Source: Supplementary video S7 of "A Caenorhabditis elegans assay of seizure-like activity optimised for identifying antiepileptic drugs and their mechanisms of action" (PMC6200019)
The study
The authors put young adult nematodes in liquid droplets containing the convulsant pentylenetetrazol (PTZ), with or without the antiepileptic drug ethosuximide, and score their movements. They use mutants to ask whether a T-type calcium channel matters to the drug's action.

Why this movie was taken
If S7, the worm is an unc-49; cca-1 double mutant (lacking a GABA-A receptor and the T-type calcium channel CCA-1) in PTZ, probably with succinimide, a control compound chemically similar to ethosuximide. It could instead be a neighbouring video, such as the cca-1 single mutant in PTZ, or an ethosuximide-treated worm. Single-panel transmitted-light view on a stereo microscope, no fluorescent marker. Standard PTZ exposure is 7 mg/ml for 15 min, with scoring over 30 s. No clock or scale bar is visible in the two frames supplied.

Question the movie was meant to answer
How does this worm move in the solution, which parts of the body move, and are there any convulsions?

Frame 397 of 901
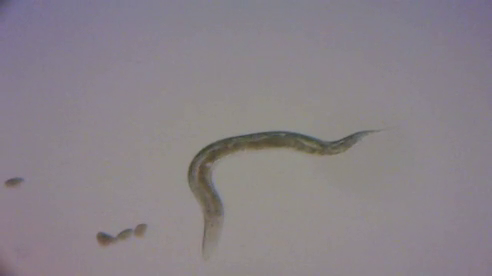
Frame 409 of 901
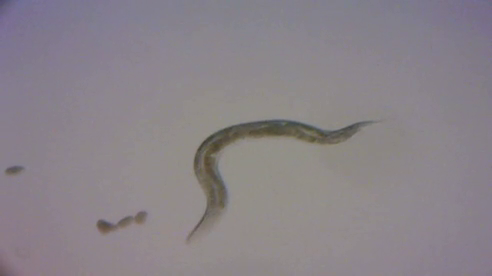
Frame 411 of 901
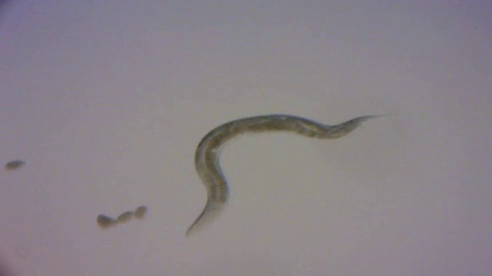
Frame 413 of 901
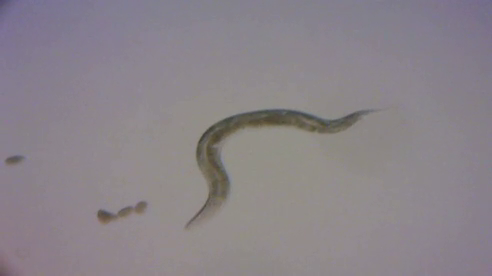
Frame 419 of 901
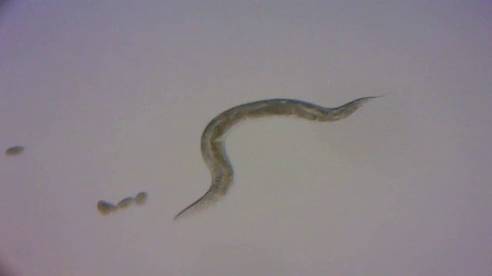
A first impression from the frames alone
The slow head stroke may advance in steps set by the fast head shortenings. From the notes: in frames 397-419 the head swing stalls as the head shortens and jumps about 4% of body length as it lengthens again. The stroke also advances in steps at 283-325 and 619-681. Inference: each contraction of both sides may briefly brake the one-sided bend, and its release may let the bend move on. The fast pulses would then help set the slow speed, instead of being a separate activity as the summary suggests. Against this, the swings at about 361-381 and 795-841 looked fairly smooth despite pulses, so the coupling may be intermittent or chance.

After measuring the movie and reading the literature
Convulsing worm's head swings in pulse-timed steps
In this one convulsing worm the slow head swing was faster around the moment the head was shortest in 26 of 34 convulsion cycles, but a second convulsing worm did not show this cycle by cycle (4 of 11), and an almost pulse-free, drug-treated worm swung about as slowly.

A GABA-A receptor mutant in PTZ shows two movements at once: fast axial shortenings of the head (the convulsions) and a slow side-to-side swing. The first reader suspected that each shortening brakes the swing and each release lets it go on, so that convulsions help set the slow speed.

Limits first. The only other convulsing worm tracked, S1, fails the cycle test (4 of 11), although its phase analysis agrees. Full frame rate, more worms and muscle imaging were not available, and S6 was not opened.

I tracked the centreline and measured head length from internal landmarks. The pulses are clear: 52, about 1.9 Hz if the movie runs at 30 fps. The plate was moved by about 8 px in frames 391-397 and 31 px in 403-419, so the apparent jump there is partly a pan. Head angle is immune to translation, and the steps remain in angle: in 381-431, 4 of 4 pulses show a speed peak within 4 frames after the shortest point. The swing slows but does not stop in 397-419.

Across all strokes the tip turns at 57 deg/s around the shortest head and 24 around the longest (26 of 34 cycles, p=0.0007), mostly in one direction (16 of 18 against 10 of 16). Subtracting body rotation weakens this (25 of 38, p=0.037), and the neck behind the tip shows no significant directed locking (p=0.12-0.18).

Is it braking? With the body-relative angle, lengthening is indeed faster (29 of 38). But the almost pulse-free ethosuximide worm S5 shows the same (16 of 19), and geometry explains its locking: a curved head that lengthens must rotate by curvature times length change (20 falls to 3 deg/s). What geometry does not remove is the in-phase part at the tip of the convulsing worms. A pulse that contracts the stroke side a little more would produce it; that cause is untested.

Do pulses set the slow speed? S5 has almost none and swings about as slowly (median 20 deg/s against 17). This speaks against it, though S5 is one drug-treated worm.

The paper counts head bobs. I opened Fig. 6 and the supplement and read keyword passages; none relates bobs to bending. Slow undulation and co-contraction in unc-49 are known (PMC7986531). What is left as new is the within-pulse timing, in one worm.

Verdict: stepwise timing is likely in this worm and unproven beyond it; braking and speed-setting are not supported.

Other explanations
1. Brake-and-release (first reader). For: slow shortening then surge at the start of lengthening in 397-419; body-relative lengthening faster in 29/38 cycles. Against: lengthening is also faster in the almost pulse-free S5 (body-relative 16/19; other segments 10/13 to 13/15), where geometry explains it; with lab heading of the tip the shortening half is not slower (47 vs 34); and the slowest phase is full extension. Likelihood 0.15.

2. Geometry or tip-tracking error: a curved head that changes length changes heading by curvature x length change. For: r 0.45-0.52 and coefficient 1.0-1.15 in tissue-scaled segments of this worm; it removes locking in negative strokes at 20-50 px (20 to 6 deg/s, p=0.45) and all apparent locking in S5 (20 to 3 deg/s, p=0.68; coefficient 0.92, r=0.59). Against: at the tip the fit is poorer (r about 0.2, coefficient 1.7; S1 r=0.16, coefficient 0.66) and an in-phase part remains. It contributes; as sole cause 0.35.

3. Stage movement. For: pans at 391-419 and 541-577. Against: heading is unaffected by translation, and steps also occur at about 240-360 without pans. It explains only lab-frame jumps.

4. Pulses set the slow speed. Against: S5 has 1.7 pulses per 900 frames (main 55.7) with a similar slow speed (mean 31, median 20 deg/s; main 24 and 17; S1 19 and 15). One drug-treated worm, so not decisive. Likelihood 0.1.

5. Chance in one worm, with several tests run. For: S1 cycle test 4/11. Against: 26/34 and three segments agree. Likelihood 0.15.

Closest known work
Nearest opened: PMC7986531 (passages). GABA-transmission mutants including unc-49 undulate at lower frequency, crawling and swimming, and shrink by co-activation of dorsal and ventral muscle, occasionally spontaneously. Same: slow bending and co-contraction in unc-49. Differs: no PTZ, and in the passages read no link between shortening phase and head angular speed. Left as new: only the within-pulse timing of the swing, in one worm.

PMC11296113 (opened, passages): unc-49 alleles thrash slowly and head-bob in PTZ, scored as separate counts.

PMC7014571 (abstract only): fast motor oscillations nested in slow dynamics; no convulsions in the part seen.

PMC8560089 (abstract only): brief optogenetic inhibition of head muscle shifts the bending rhythm by phase.

PMC6200019 (source, opened): bobs counted only.

Searches in checks showed no report of stepwise bending timed by convulsions.

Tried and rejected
An early analysis tracked the tail as the head after the tip-tail contact at frames 41-57; corrected and discarded. Frames with head against tail or debris (37-59, 535-549) were excluded. Lab-frame tip displacement was rejected because of the pans. 'Lengthening frees the swing' was rejected because the same asymmetry appears in almost pulse-free S5. A fixed-side deflection in every pulse: holds show weak locking (12-16 deg/s for tip and tissue-scaled segments; p from below 0.003 to 0.15) that mostly falls to 7-12 deg/s after the geometric correction, but a body-relative angle keeps 15 deg/s (above all shifts), so a small fixed-side component is not excluded. Bend-directed locking in holds was not significant (p=0.13 and 0.08). In S5 the 'phase' is mostly small noise or tip error (0.39 px rms; peaks accepted from 0.3 px), so it is a control for artefact, not for pulses.

